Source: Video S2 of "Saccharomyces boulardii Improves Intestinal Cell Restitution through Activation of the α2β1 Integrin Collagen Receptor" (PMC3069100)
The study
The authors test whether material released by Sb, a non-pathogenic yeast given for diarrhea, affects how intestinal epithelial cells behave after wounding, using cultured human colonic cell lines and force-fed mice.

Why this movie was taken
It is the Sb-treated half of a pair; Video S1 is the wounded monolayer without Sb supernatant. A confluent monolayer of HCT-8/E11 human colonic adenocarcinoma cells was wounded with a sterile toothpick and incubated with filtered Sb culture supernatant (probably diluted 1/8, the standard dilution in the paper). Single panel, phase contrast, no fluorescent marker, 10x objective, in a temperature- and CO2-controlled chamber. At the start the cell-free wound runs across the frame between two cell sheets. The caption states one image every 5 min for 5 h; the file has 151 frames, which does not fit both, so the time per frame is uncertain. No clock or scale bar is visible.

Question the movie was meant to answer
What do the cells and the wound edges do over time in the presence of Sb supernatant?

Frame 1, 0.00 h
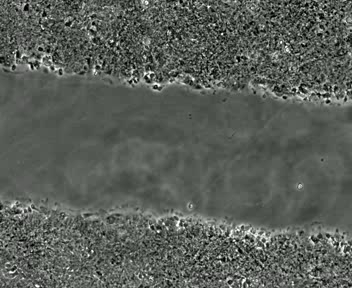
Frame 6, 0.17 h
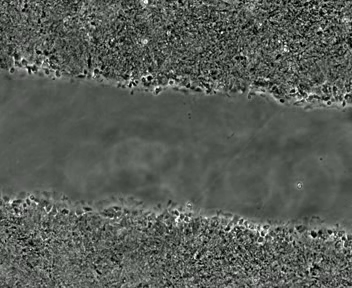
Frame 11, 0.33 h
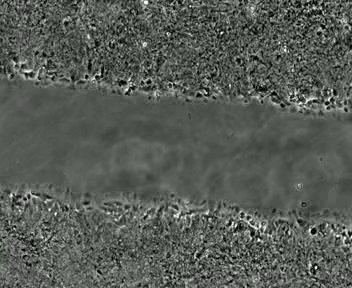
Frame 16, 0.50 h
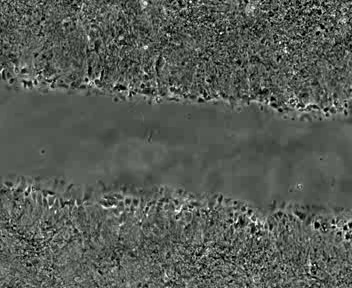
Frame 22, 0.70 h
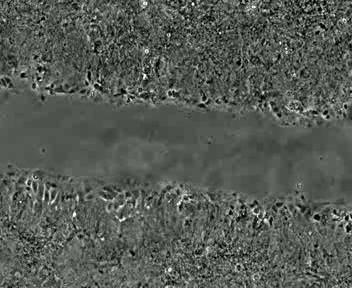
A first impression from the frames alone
Closure has two phases, and the Sb effect may lie only in the second. Frames: both fronts advance fastest in roughly the first half hour. They then slow to a low rate that changes little from about 2.2 h until the edges meet. Earlier notes record that the untreated pair starts alike and then slows much more. Inference: the first phase may be release of crowding and passive spreading, needing no Sb factor. The second may be active, adhesion-dependent crawling, which Sb factors could sustain. A single closure percentage would hide this. One pair with unequal gaps and an uncertain frame interval cannot prove it.

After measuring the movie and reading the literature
Wounds close fast then slowly, with or without yeast
Both wounds close fast and then slowly; the yeast-treated one gains most visibly once the untreated one stalls, but the paper's three-experiment plot shows the yeast effect already at one hour, so a late-only effect is not supported.

What could not be tested comes first. There is one treated and one untreated movie, with starting gaps of 121 and 100 pixels, and no experiment that adds the yeast product late or blocks one phase. Neither timing of the effect nor mechanism can be settled from the movies.

Seen in both movies and all four edges: the wound closes fast and then slowly. The treated gap falls from 121 to 62 pixels in 30 frames and needs nearly 100 more to reach 12; the untreated gap goes 100, 61, 29. Kymographs show the same bend. Closure peaks after some 6-16 frames, not at once. A two-line fit is not the best model for the treated wound in any of five measurement methods; the untreated wound is more kinked, near frame 36.

Does the yeast act only in the slow part? The pair gives mixed evidence. At equal times the treated wound is faster from the first frames, 1.5-1.7 times in pixels and 1.3-1.4 times as a share of starting width over frames 1-16; tissue behind the edge also moves faster. But at equal widths the early difference is small: closing from 80 to 65 pixels takes 9-11 frames with yeast and 9-13 without. From 50 to 35 it takes 15-19 against 47-54. That favours the first reader, though equal width compares different times, and the untreated sheet changes texture strongly between frames 49 and 73.

The paper's hourly plot of three experiments weighs against 'only'. Treated wounds are ahead at 1 h, about 36% against 24%, P<.01, and gain no clear further lead after 3 h. The text says the effect appears 'as early as 1 hour'. Hourly points cannot resolve the first half hour. Movie closure matches that plot better at 5 min per frame (mismatch 6-8 points) than at 2 min (22-24), so the reader's hours may be too short. The paper's inhibitor and antibody figures are end points and cannot assign a phase.

The general idea is in print: Murrell et al. describe fast edge spreading followed by slower sheet migration, and Kauanova et al. report early deceleration in several lines. What remains is a possible delay of the stall by the yeast product, seen in one pair. The passive-release and crawling mechanisms are untested. I rate the finding low.

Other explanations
1. First reader's model (passive, Sb-independent start; Sb-sensitive crawling later). For: equal-width comparison, and f46-67 ratio 2.3-2.8 in 5 of 5 methods. Against: Fig 1B at 1 h; equal-time early difference; rate rises over the first 10-15 frames, where simple elastic release should be fastest at once (modest rise, some confidence intervals overlap). About 15%.

2. Early edge spreading, then slower sheet migration, in both conditions. For: motion falls from 0.83 near the edge to 0.04 px/frame beyond 65 px (f9-17), so the sheet stretches; reported before in another cell type. Against: no break is needed to fit Sb. About 50% as a partial description, compatible with the best explanation.

3. The control movie exaggerates the late contrast: its upper-sheet texture SD rises from 26-29 (f33-49) to 55 (f73); the Sb sheet stays at 29-37. Against: the control slows at about f38-46, before most of that rise. About 30% contributory.

4. Width mismatch (121 vs 100 px) produces the early difference in this pair. For: equal-width result. Against: f1-16 ratio still 1.3-1.4 after scaling, and Fig 1B is scaled to wound area. About 30% for the movie pair only.

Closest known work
Nearest: PMC3167843 (passages opened), Murrell et al. 2011: a denuded epithelial sheet 'heals in two phases', fast edge-cell spreading (1-3 h) then slower net sheet migration. Same idea; differs in mammary cells, enzymatic denudation, no Sb.

PMC3069100 (source, opened): same system; Fig 1B already plots deceleration and an effect at 1 h.

PMC7991799 (passages opened), Kauanova et al. 2021: A549, HT1080 and HaCaT decelerate for hours; all lines fairly linear at 5-11/12 h; stresses choice of time window. No yeast factors.

PMC3447864 (passages opened): same group's αvβ5 follow-up; end-point closure, no phase analysis found in the passages read.

PMC4208362 and PMC3569445: seen as search results only.

Left as new: only the possible Sb delay of the stall, in one pair.

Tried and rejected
My first conclusion, that the movies themselves show an early Sb effect, was narrowed after the equal-width test came out against it; Fig 1B now carries that point. A 'two-line versus double exponential' contrast was also narrowed: the best smooth model differs by method. The plain mask loses most of the gap by f111; the seam tracker can catch on debris and halo, hence several settings. First seam script crashed. Frame repeats and drift rejected as causes. Passive spreading and active crawling cannot be separated without a marker or inhibitor.

